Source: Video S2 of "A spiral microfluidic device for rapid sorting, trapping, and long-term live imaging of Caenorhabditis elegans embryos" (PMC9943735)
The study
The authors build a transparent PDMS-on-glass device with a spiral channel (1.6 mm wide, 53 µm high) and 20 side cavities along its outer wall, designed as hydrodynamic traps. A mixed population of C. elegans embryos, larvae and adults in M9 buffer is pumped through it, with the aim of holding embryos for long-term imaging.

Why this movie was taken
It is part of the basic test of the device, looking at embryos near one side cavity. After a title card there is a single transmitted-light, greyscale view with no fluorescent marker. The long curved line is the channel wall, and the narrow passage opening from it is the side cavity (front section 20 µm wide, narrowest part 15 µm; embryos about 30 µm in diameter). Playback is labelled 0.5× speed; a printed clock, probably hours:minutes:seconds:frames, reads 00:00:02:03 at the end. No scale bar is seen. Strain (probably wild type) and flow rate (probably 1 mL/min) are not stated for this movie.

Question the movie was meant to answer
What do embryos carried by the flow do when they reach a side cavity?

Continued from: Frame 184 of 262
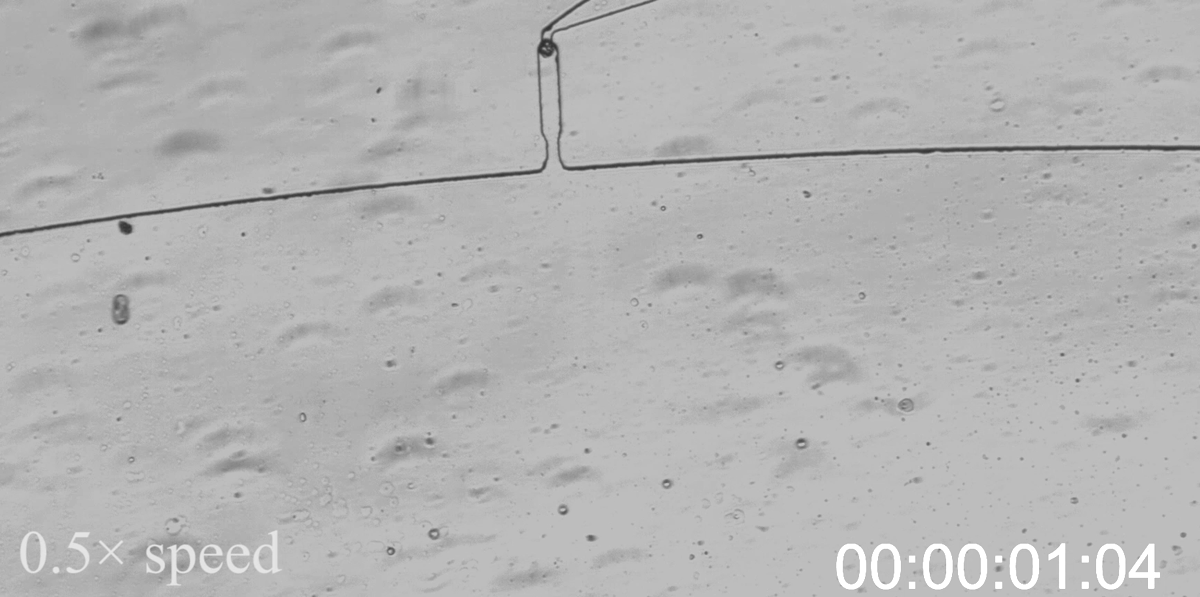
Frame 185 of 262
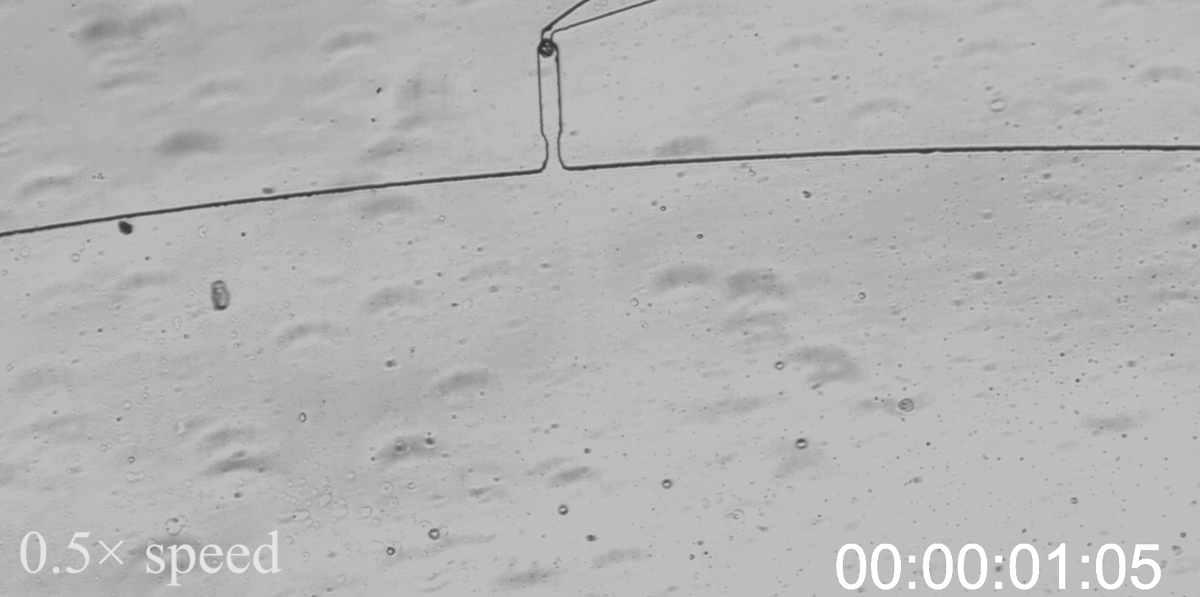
The second embryo is still carried by the main stream toward the cavity, now covering about 165 µm in one tick, roughly 4 mm/s if ticks are real time, compared with about 125 µm before. It may have risen or sunk into faster fluid nearer mid-height, or the ticks may not represent equal recording intervals, so one longer step does not establish acceleration.

Its distance from the outer wall is still about 150 µm. Its long axis stays roughly across the flow, but its wall-side end has swung back by about 12°, which is opposite to the turn that following the wall's curve would give. The texture inside the eggshell looks different from a tick ago while the overall outline is similar. Rolling about the long axis with a slight wobble would produce both, which modestly supports my log-rolling idea, although motion blur could contribute.

The mouth is still about 550 µm ahead, beyond any evident pull. The trapped embryo does not move.

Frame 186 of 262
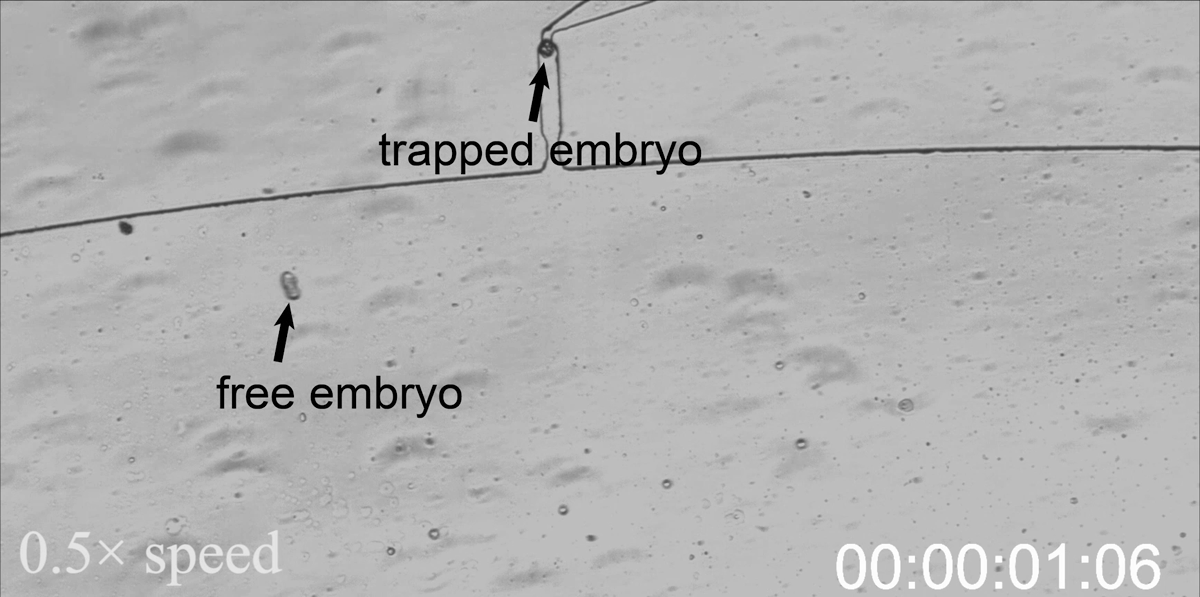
The main stream keeps carrying the second embryo past the outer wall, and the authors' label now names it a free embryo. This step is about 120 µm, after 165 µm and 125 µm, so the longer one was not the start of sustained acceleration toward the cavity. The embryo may be bobbing between faster and slower layers, or the recording intervals may be uneven.

Its long axis has tilted by about another 10° in the same sense, so that the end farther from the wall now clearly leads. Faster fluid away from the wall would turn it this way, but in so shallow a channel the sideways shear at 150 µm should be weak. A wobble in its rolling is therefore at least as likely.

Its distance from the wall is unchanged with about 450 µm to go, so there is still no visible pull inward. The trapped embryo remains seated.

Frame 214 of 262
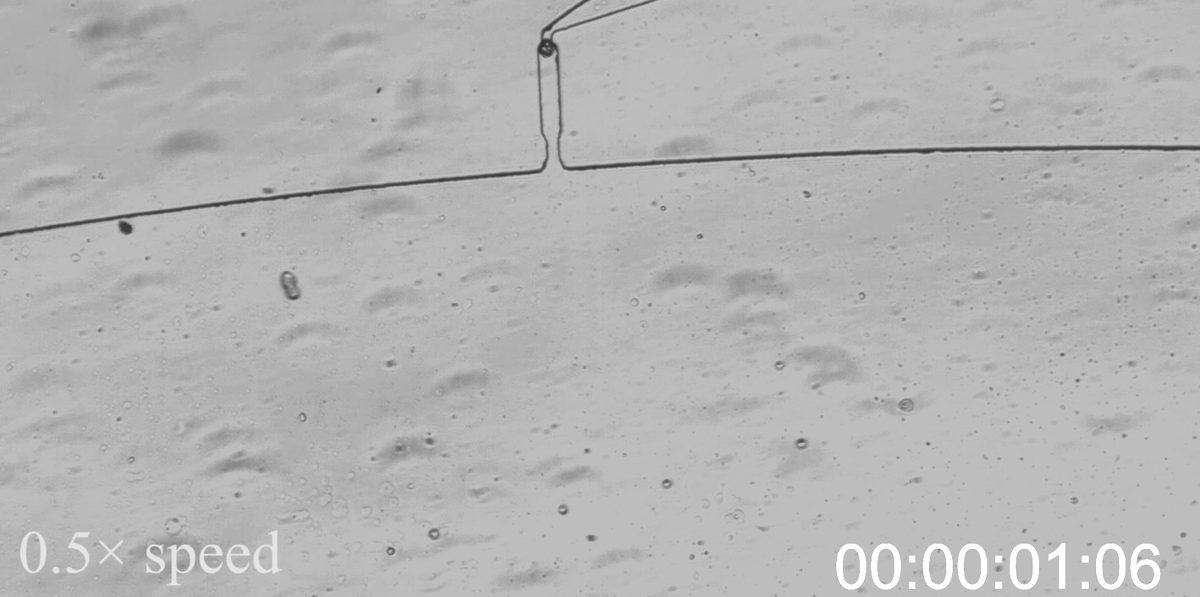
Neither embryo does anything over this interval: the clock stays at the same tick while the labels are shown and removed, so this is a held image. The free embryo's apparent halt is therefore not hesitation or capture, and the trapped embryo's stillness adds no evidence of secure holding.

With the label gone, the cavity can be seen to hold only the one embryo, with roughly 180 µm of empty passage between it and the mouth. That is room for about three more embryos lined up end to end. If the free embryo is carried past, lack of space will not be the reason. Its distance of about 150 µm from the wall need not be the reason either: in the authors' companion sorting movie, an embryo about equally far out is drawn into an empty cavity. Too little fluid turning into the mouth, perhaps because the seated embryo partly blocks the inner neck, would then be the likelier cause. A single passage could not establish this.

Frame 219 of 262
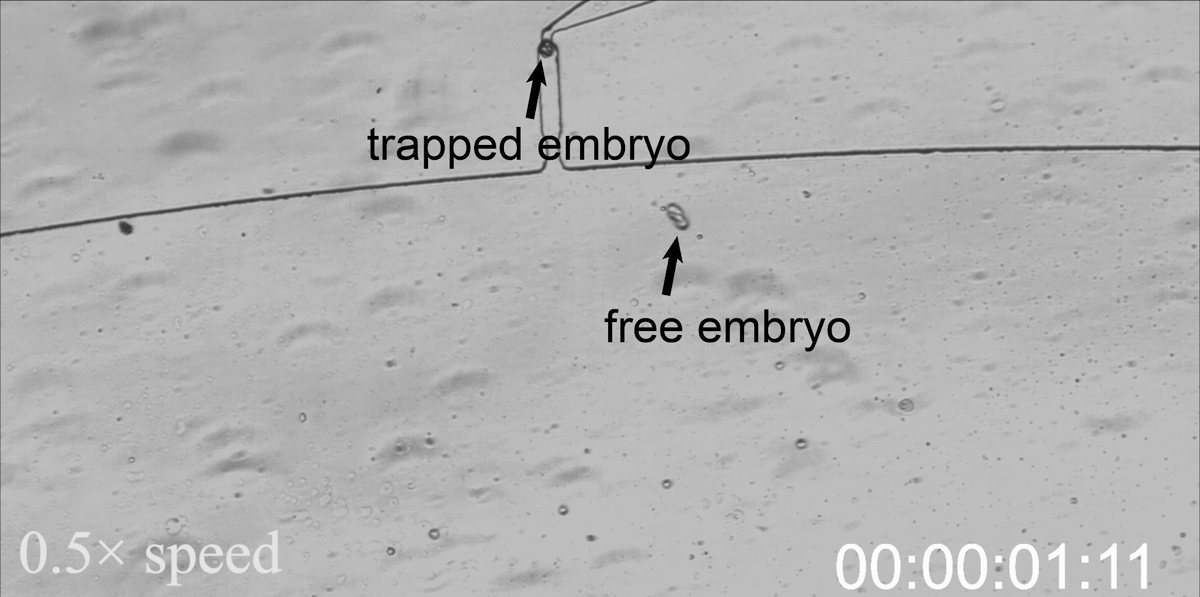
The main stream carries the free embryo past the occupied cavity, but not along a strictly parallel path. It draws closer to the outer wall, from about 145 µm to roughly 87 µm away. The shift begins just before the mouth, and its largest single step, nearly 30 µm, comes as it crosses. This fits M9 still leaking into the passage around the trapped embryo: removing the wall layer would bend neighbouring streamlines inward, yet leave an embryo this far out in the through-flow. Drift unrelated to the cavity remains possible.

So the seated embryo is probably a partial plug, and my earlier reading of no inward pull held only upstream.

The free embryo also rocks. Its wall-side end goes from trailing by about 16° to leading by about 9° short of the mouth, then back to trailing by about 30° beyond it. Drag by slower fluid near the wall would turn it in one sense only, so a wobbling roll fits better, although suction from the mouth could add to the last swing. Its steps vary between about 95 and 175 µm without a trend, favouring uneven frame intervals over real speed changes. The trapped embryo stays seated, so this passage did not dislodge it.

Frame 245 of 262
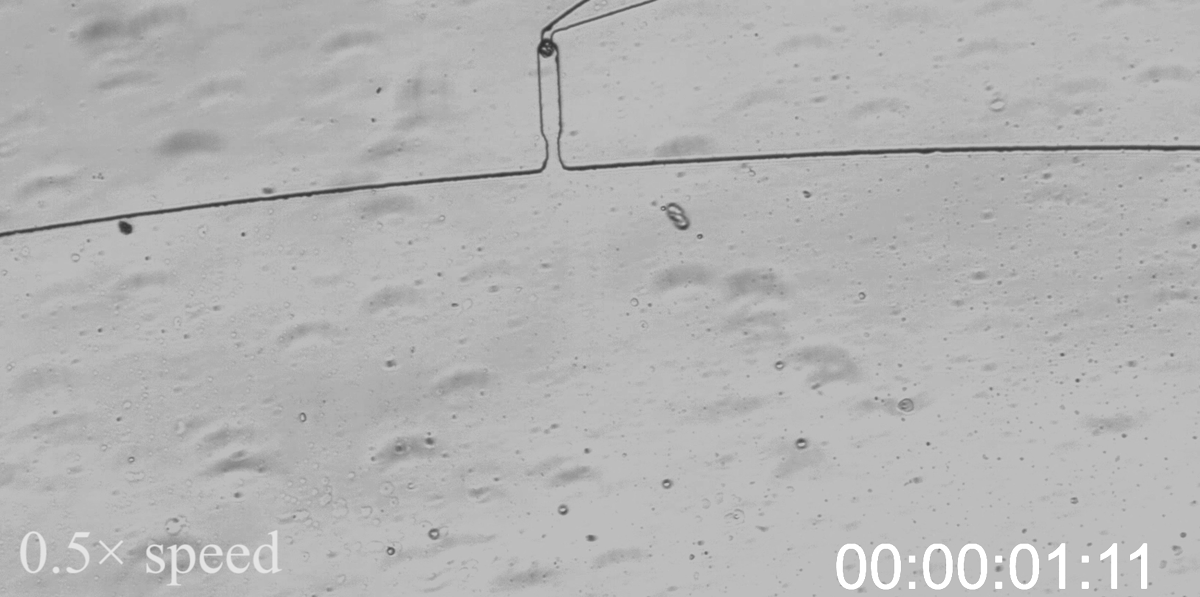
Neither embryo does anything new: the clock holds at the same tick while the labels come off, so this is another held image. The free embryo's halt about 200 µm past the cavity mouth is not settling or sticking, and the trapped embryo's stillness adds no evidence of secure holding.

With the labels gone, the passage between the mouth and the seated embryo is plainly still empty, so the free embryo was not kept out by a queue of others. It passed too far out for whatever fluid entered the mouth to capture it. In the authors' companion movie, an embryo starting about equally far from the wall was swept into an empty cavity, so the seated embryo has probably cut the inflow here. That rests on one case of each, and the two flows may have differed.

The free embryo's contents appear as bright and dark bands inside a smooth outline. These could be a folded late-stage body or simply refraction by the eggshell and cells, so its stage remains unknown. The smooth outline gives no sign that the flow has damaged the shell.

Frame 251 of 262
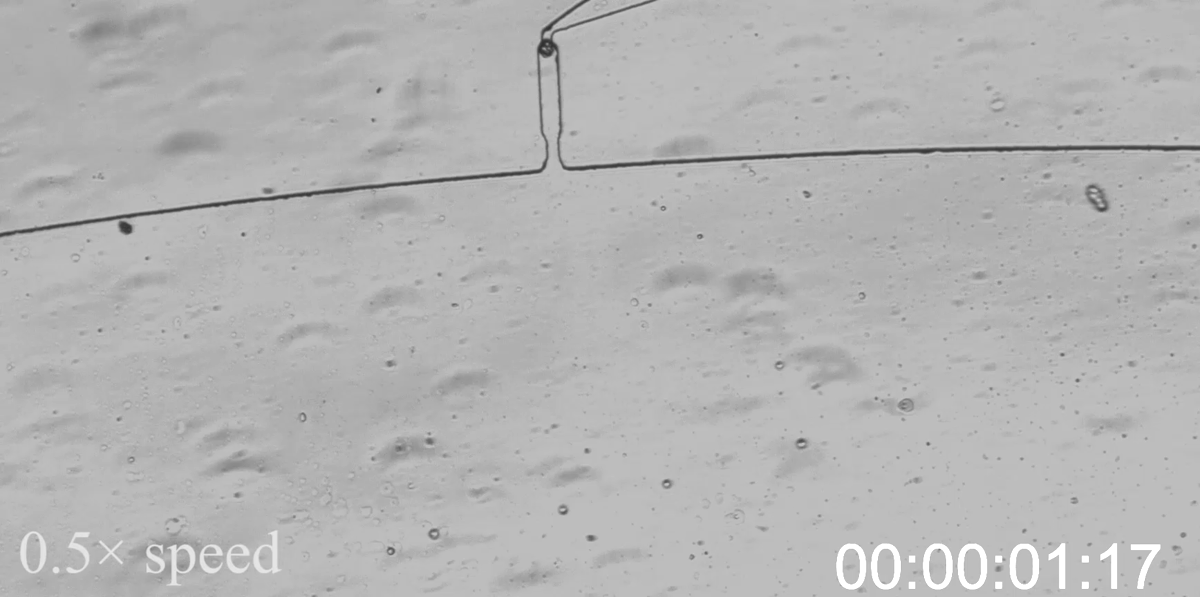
The main stream carries the free embryo onward from the cavity, about 670 µm in six ticks. It stays roughly 80–87 µm from the outer wall, closing by only a few micrometres. The inward shift was therefore largely confined to the region near the mouth, which supports M9 leaking past the trapped embryo and makes drift unrelated to the cavity less likely.

The embryo keeps rocking, now through a wider angle: its wall-side end goes from trailing by about 30° to leading by a similar angle, then back to trailing within five ticks. Rocking this strong, well away from the mouth, does not need suction. A rigid ellipsoid rolling with a wobble ("kayaking") in the shear between floor and ceiling would swing this way, and shear at these speeds would give a comparable period. Muscle activity is not needed. The trapped embryo stays seated.

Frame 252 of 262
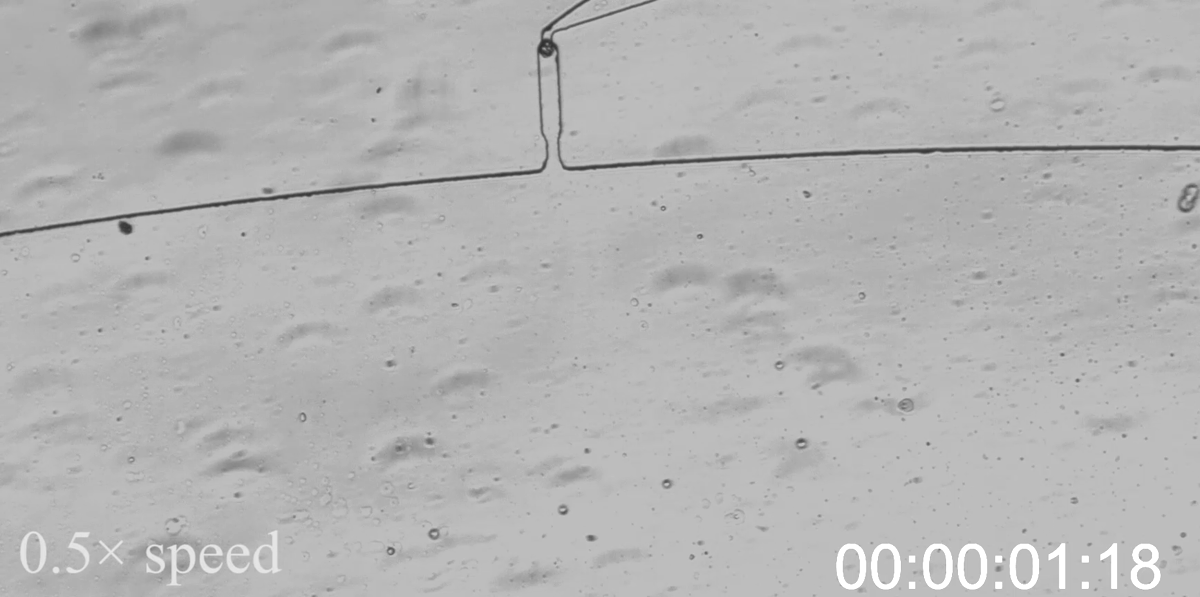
The main stream is carrying the free embryo out of view, leaving the cavity with its single occupant. The embryo advances about 145 µm in this tick, within its earlier range, and remains roughly 80 µm from the outer wall. Its path therefore still follows the wall well beyond the mouth, with no return to its original distance and no further inward drift.

Its wall-side end swings from trailing by about 30° to leading by about 25°, and the bright pattern inside the eggshell rearranges with it. The same abrupt swing took place five ticks earlier, so the wobble repeats about every five ticks, which fits a regular roll better than irregular twitching. With an average shear of roughly 150 per second between floor and ceiling, a free ellipsoid of this shape would turn in about two to three ticks. A slower turn would be expected nearer mid-height, where shear is weaker, or under such close confinement. Extra turns hidden between frames cannot be excluded.

The trapped embryo does not shift.

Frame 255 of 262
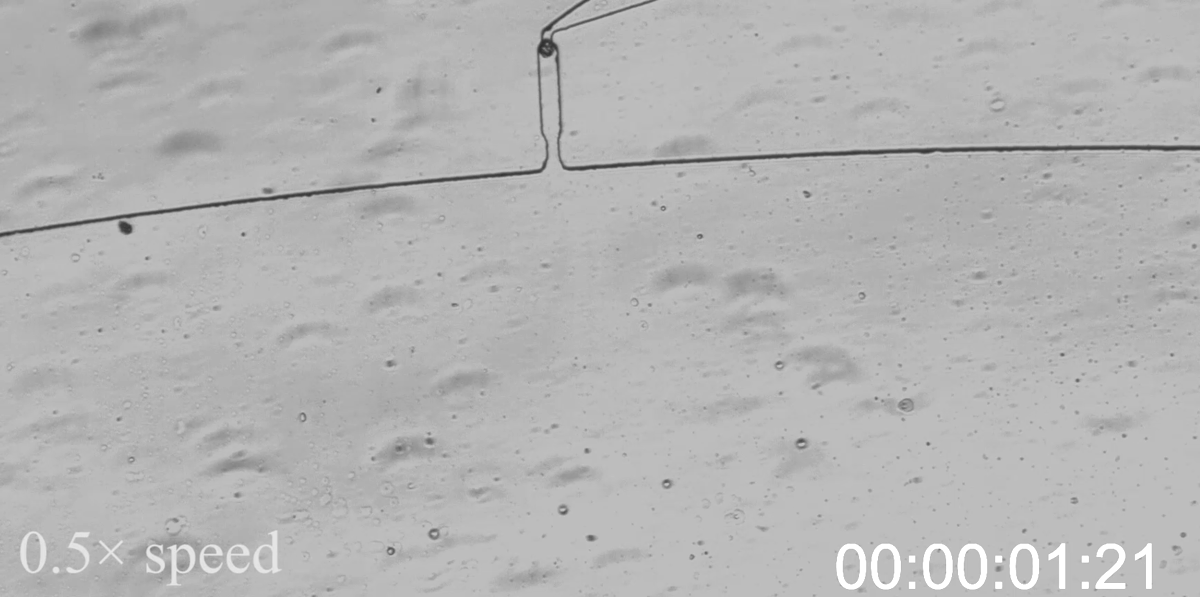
The free embryo has now been carried out of the field by the main stream, and the first embryo remains alone in the cavity, seated at the inner pinch with an unchanged outline. Inside that outline its bright patches have begun to dim, while the walls and the stuck dark body stay the same. This suggests that its contents are starting to move, or that it is tilting very slightly.

The free embryo is gone within one tick of reaching the downstream edge, as its earlier steps would predict. It took about 15 ticks to cross the view, probably 0.6 s or less, and no third embryo follows.

Its roughly 60 µm inward shift allows a check on the leak. If that shift were all fluid turning into the cavity, about 4% of the channel's flow would have to squeeze past the seated embryo, at some three times the main-stream speed within the passage. That is a lot for a plugged neck, so I stated the leak too firmly: the gaps above or below the eggshell must be large, or part of the shift had another cause. If the leak is real, only embryos within about 60 µm of the wall would probably be drawn in.

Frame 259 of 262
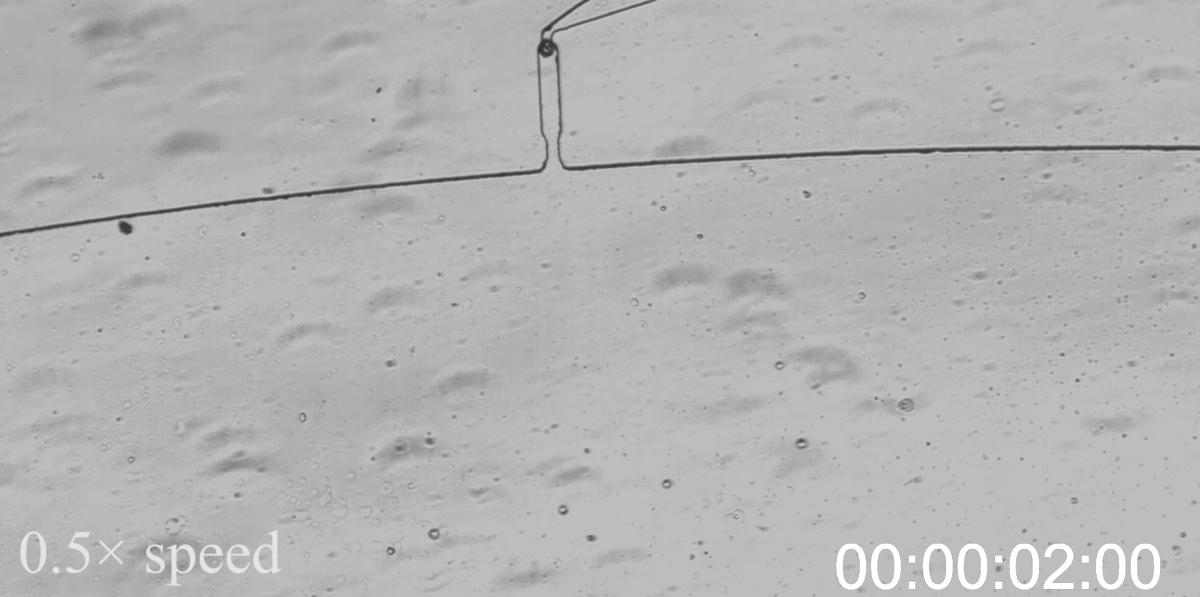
The trapped embryo moves inside its shell as the clock reaches two seconds, while its outline stays seated at the inner pinch. Its brightest internal patch has slid by about 3–4 µm within a few ticks and a neighbouring patch has dimmed, with the passage walls and the stuck dark body unchanged. Cell division and body elongation are far too slow for this, and a turn in the plane of view does not account for it. A muscle-driven movement of the body is the likeliest cause; a slight tilt of the whole embryo is possible. In the authors' longer movie of a trapped embryo, the contents are still at the bean and comma stages and move inside the shell from about the 2-fold stage, in line with muscle activity beginning after about 1.8-fold (PMC11189629). If this is a twitch, the occupant is alive and late-stage.

With the free embryo gone, nothing visible is drifting, so these ticks add little evidence that the trap resists a current. The stronger evidence remains the roughly 15 ticks when the free embryo was moving past and the trapped one did not shift.

One passage cannot establish that occupancy excludes others, and two seconds is too brief to show normal development, which would need imaging through to hatching.

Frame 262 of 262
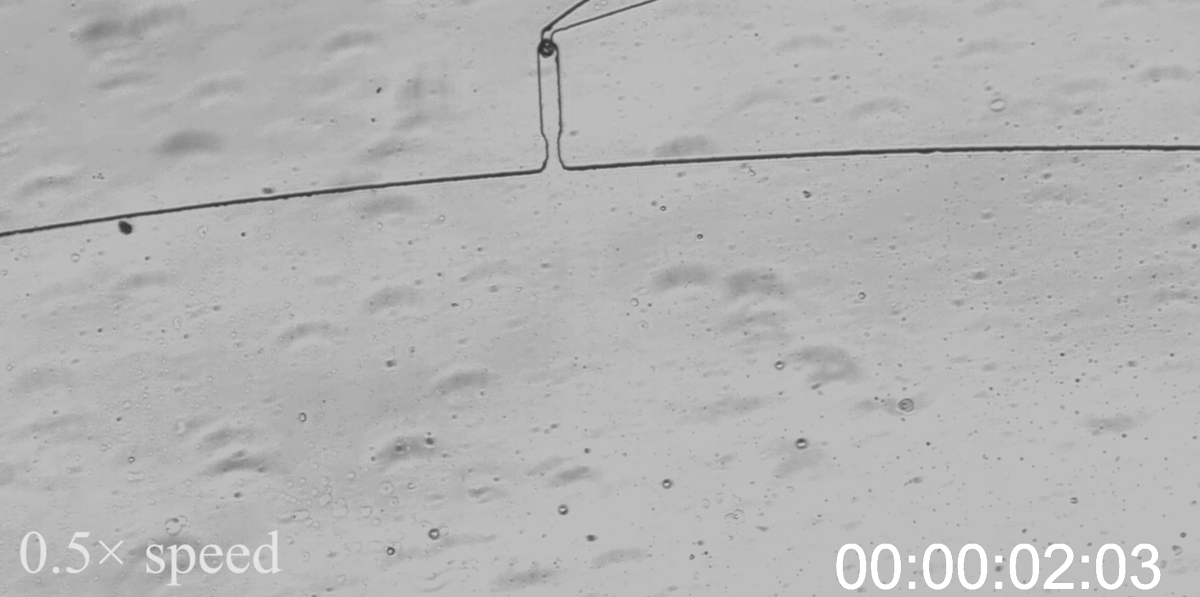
The trapped embryo stays seated at the inner pinch through the last three clock ticks, with no drift or change of outline, and no other embryo arrives. The shift inside its shell slows: the displaced bright patch holds its new place and a fainter neighbour still creeps aside, as a brief body movement coming to rest would look.

Its round outline does bear on the leak I discussed. In the authors' companion movie, an embryo that is elongated while drifting looks round, at about its own short axis, as soon as it is seated, which supports an end-on seat here. The roughly 50 µm long axis would then stand almost the full 53 µm height of the passage. My requirement for large gaps above or below the eggshell would fail, leaving only gaps around its tapered ends. A strong leak becomes less likely, and part of the free embryo's inward shift may have had another cause, although its lasting nature and its place at the mouth still point to some fluid entering.

The movie therefore ends with one seated occupant and one neighbour carried past. How the occupant was captured, and whether its presence excluded the neighbour, remain untested here.

